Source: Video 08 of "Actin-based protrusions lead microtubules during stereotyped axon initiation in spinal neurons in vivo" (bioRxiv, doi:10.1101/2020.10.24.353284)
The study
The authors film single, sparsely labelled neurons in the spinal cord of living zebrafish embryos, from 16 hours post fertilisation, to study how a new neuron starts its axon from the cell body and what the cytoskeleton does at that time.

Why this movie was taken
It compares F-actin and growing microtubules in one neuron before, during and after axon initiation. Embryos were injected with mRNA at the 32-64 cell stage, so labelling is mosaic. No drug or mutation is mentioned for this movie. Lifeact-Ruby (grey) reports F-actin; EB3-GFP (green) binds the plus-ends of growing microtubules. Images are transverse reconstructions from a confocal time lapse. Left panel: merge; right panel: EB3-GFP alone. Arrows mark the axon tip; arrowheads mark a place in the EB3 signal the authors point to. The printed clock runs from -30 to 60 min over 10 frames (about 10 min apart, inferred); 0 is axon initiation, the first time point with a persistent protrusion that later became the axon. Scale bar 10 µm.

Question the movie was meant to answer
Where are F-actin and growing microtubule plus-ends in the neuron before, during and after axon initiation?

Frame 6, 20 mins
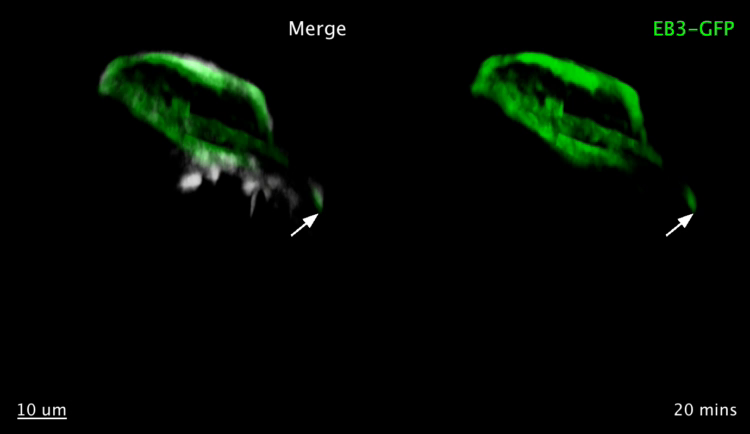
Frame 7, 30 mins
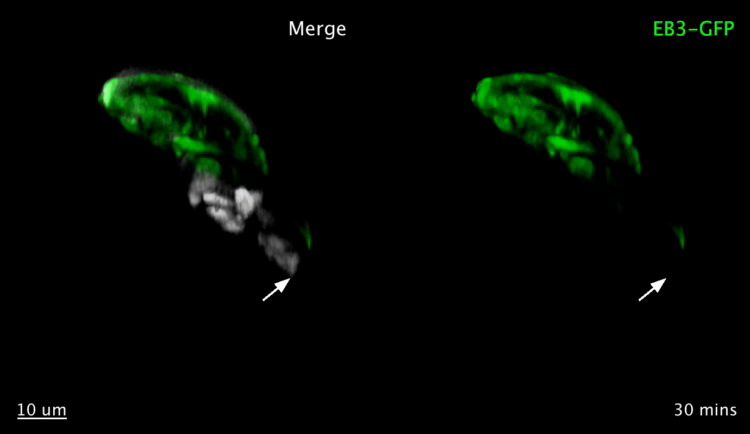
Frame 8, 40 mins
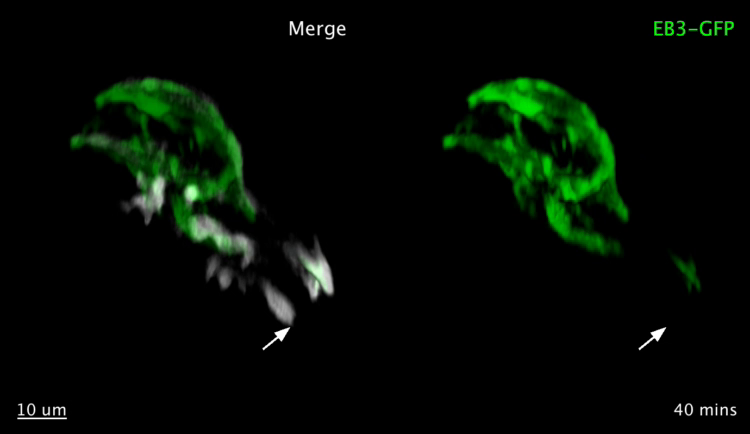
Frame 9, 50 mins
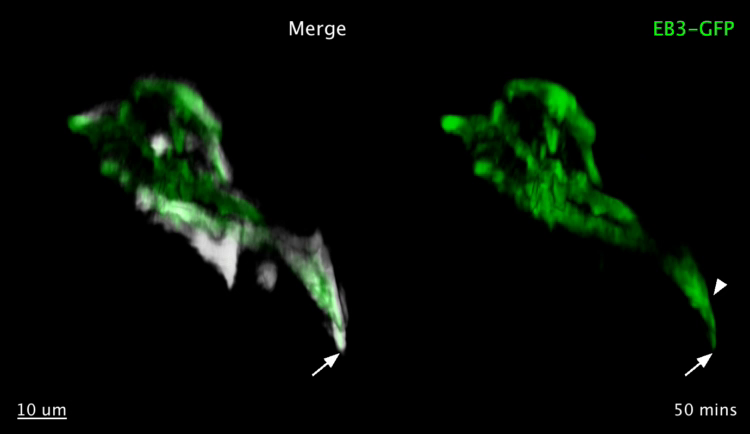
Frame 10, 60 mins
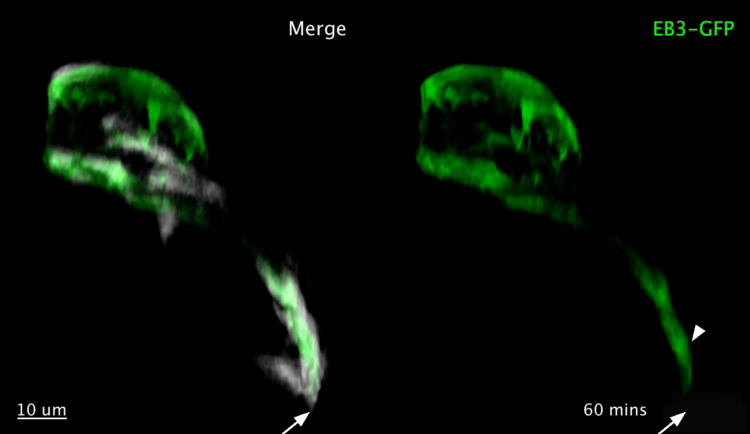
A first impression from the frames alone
The leading EB3-free actin lobe is lost and the EB3-containing neighbour becomes the axon. At 30 and 40 min the scored tip is an actin lobe without detectable EB3. By 50 min only a small isolated actin remnant lies near its former place, while the adjacent EB3-containing fan has become a long taper. The branch that was furthest out therefore lost. In other neurons microtubule invasion stabilises branches, so branch selection by microtubules is plausible, possibly as a step separate from initiation. The movie has one such event and a ten-minute gap, so the order of EB3 entry and lobe loss is unknown.

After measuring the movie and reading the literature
Axon lobe probably not free of growing microtubules
In one zebrafish neuron, an actin lobe that seems empty of growing microtubules in 10-minute snapshots probably does receive them: a faster film of the same cell at one of the two time points shows them entering what is most likely that lobe while they leave its neighbour, so the snapshots cannot show that microtubules picked the winner.

Limits first. There is one neuron, one event and one fast burst. The two views could not be registered, and a shared-axis comparison fails unless the view is turned about 40 degrees or more. No fast film exists at 40 min. What removed the lobe is untested.

A new zebrafish spinal neuron forms an actin-rich protrusion, pauses, then grows an axon. The first reader saw an actin lobe without EB3 at 30 and 40 min, next to an EB3-bearing neighbour, and an axon-like taper on the EB3 side at 50 min. They proposed that microtubules select the surviving branch.

The rendered picture is as described. The lobe is bright in actin with an EB3 mean of zero in 2 of 2 snapshots, while the neighbour reads about 45 and 19. At 50 min an EB3-negative actin spot lies about 30 px from the old lobe centre, but another EB3-negative cluster had been about 44 px away, so the spot's origin is uncertain.

A second movie weakens the premise. Fig. 4D is stated to be the same neuron, its EB3 panels match Video 09, and its 30-min plus-end tracks cover the distal region. In Video 09 at 30 min, EB3 in an upper finger falls from 18.0 to 1.5 while a ventral lobe rises from 2.5 to 4.5, above background of at most 1.2. The lobe has at least 50 EB3-positive pixels at floor 10 in 21 of 28 frames, and the finger none in the last 12. A display floor that isolates the finger, as in Video 08, leaves only 0-22 lobe pixels in 9 of 9 early frames. So a zero in one snapshot need not mean no growing microtubules.

Three results count against this reading. A third site stays visible at that floor, though Video 08 shows little EB3 near its proximal actin cluster. The distances of lobe and finger disagree without a view rotation. And the lobe's EB3 is truly dim at a floor of 30. A quantitative bias toward the future axon, and so branch selection, remains possible but is not shown.

The source plots these frames without discussing the switch. Its supplements 2, 3 and 6 show ten more cells with EB3, too sparsely in time to score lobe choice. It already proposes that microtubules stabilise nascent axons (published version), and EB3 invasion is known to accompany stable filopodia in zebrafish sensory axons.

Verdict: appearance confirmed; EB3-free status probably a display and sampling artefact (about 65%); selection not supported by this movie. What remains is a shift of plus-ends between parts of a paused nascent axon, seen once.

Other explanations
1. Microtubule-based branch selection, about 15% (untested, not refuted). For: 1 of 1 event has the taper on the side rendered with EB3; stable filopodia are often EB3-invaded in zebrafish sensory axons (PMC5397401). Against: EB3 occupancy reverses in the 1 burst filmed; order of EB3 entry and lobe loss unknown.
2. The lobe has no EB3 and the Video 09 ventral part is a different lobe, about 20% (overlaps rival 1). For: distance-ratio mismatch without rotation. Against: shared three-part pattern and only one distal actin lobe in the Fig. 4D still.
Fate of the lobe, independent of the above and unresolved: 3. merged or swept into one growth cone, about 45%. For: one outline encloses both parts; larger distal piece at 50 min (3339 px). Against: an isolated spot remains. 4. Retracted as ordinary turnover, about 40%. For: transient protrusions are usual and the spot may be its remnant. Against: the spot may come from another cluster.
5. Two different cells, under 5%: one outlined cell in Video 09.

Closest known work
Nearest opened: PMC9638849, the peer-reviewed version of the source. Same neurons and EB3 experiment; F-actin more distal than EB3; few plus-ends in the newborn protrusion; microtubules probably stabilise and dilate it. Left as new: only that plus-ends shift between parts of one protrusion within one burst of one cell, which the paper's movie and tracks contain but the passages read do not describe. PMC5397401 (opened): zebrafish sensory axons, stable filopodia often EB3-invaded, collapsing ones usually not; differs in being axon-shaft filopodia. Abstracts only: PMC6056669, cultured DRG growth cones, no polymerisation parameter specific to extension versus retraction; PMC3911915, model of competitive outgrowth; PMC4485311, review of plus-end proteins in guidance.

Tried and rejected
Dead or saturated EB3 channel: rejected, neighbour detected by the same measure. Panel misalignment: rejected, correlation 0.94-0.98. First ROIs for the 50-min parts overlapped soma, taper and arrowhead; replaced by connected components. ROI placement in Video 09: shifts tested. Display-floor simulation: supports the floor for the lobe but not for the third site. Shared-axis matching of the two views: tried, does not match without a turn of about 40 degrees or more, so correspondence remains inferred. Micrometre scale: not used; bars in Video 08 (50 px) and Fig. 4 seem by eye to give different cell sizes.

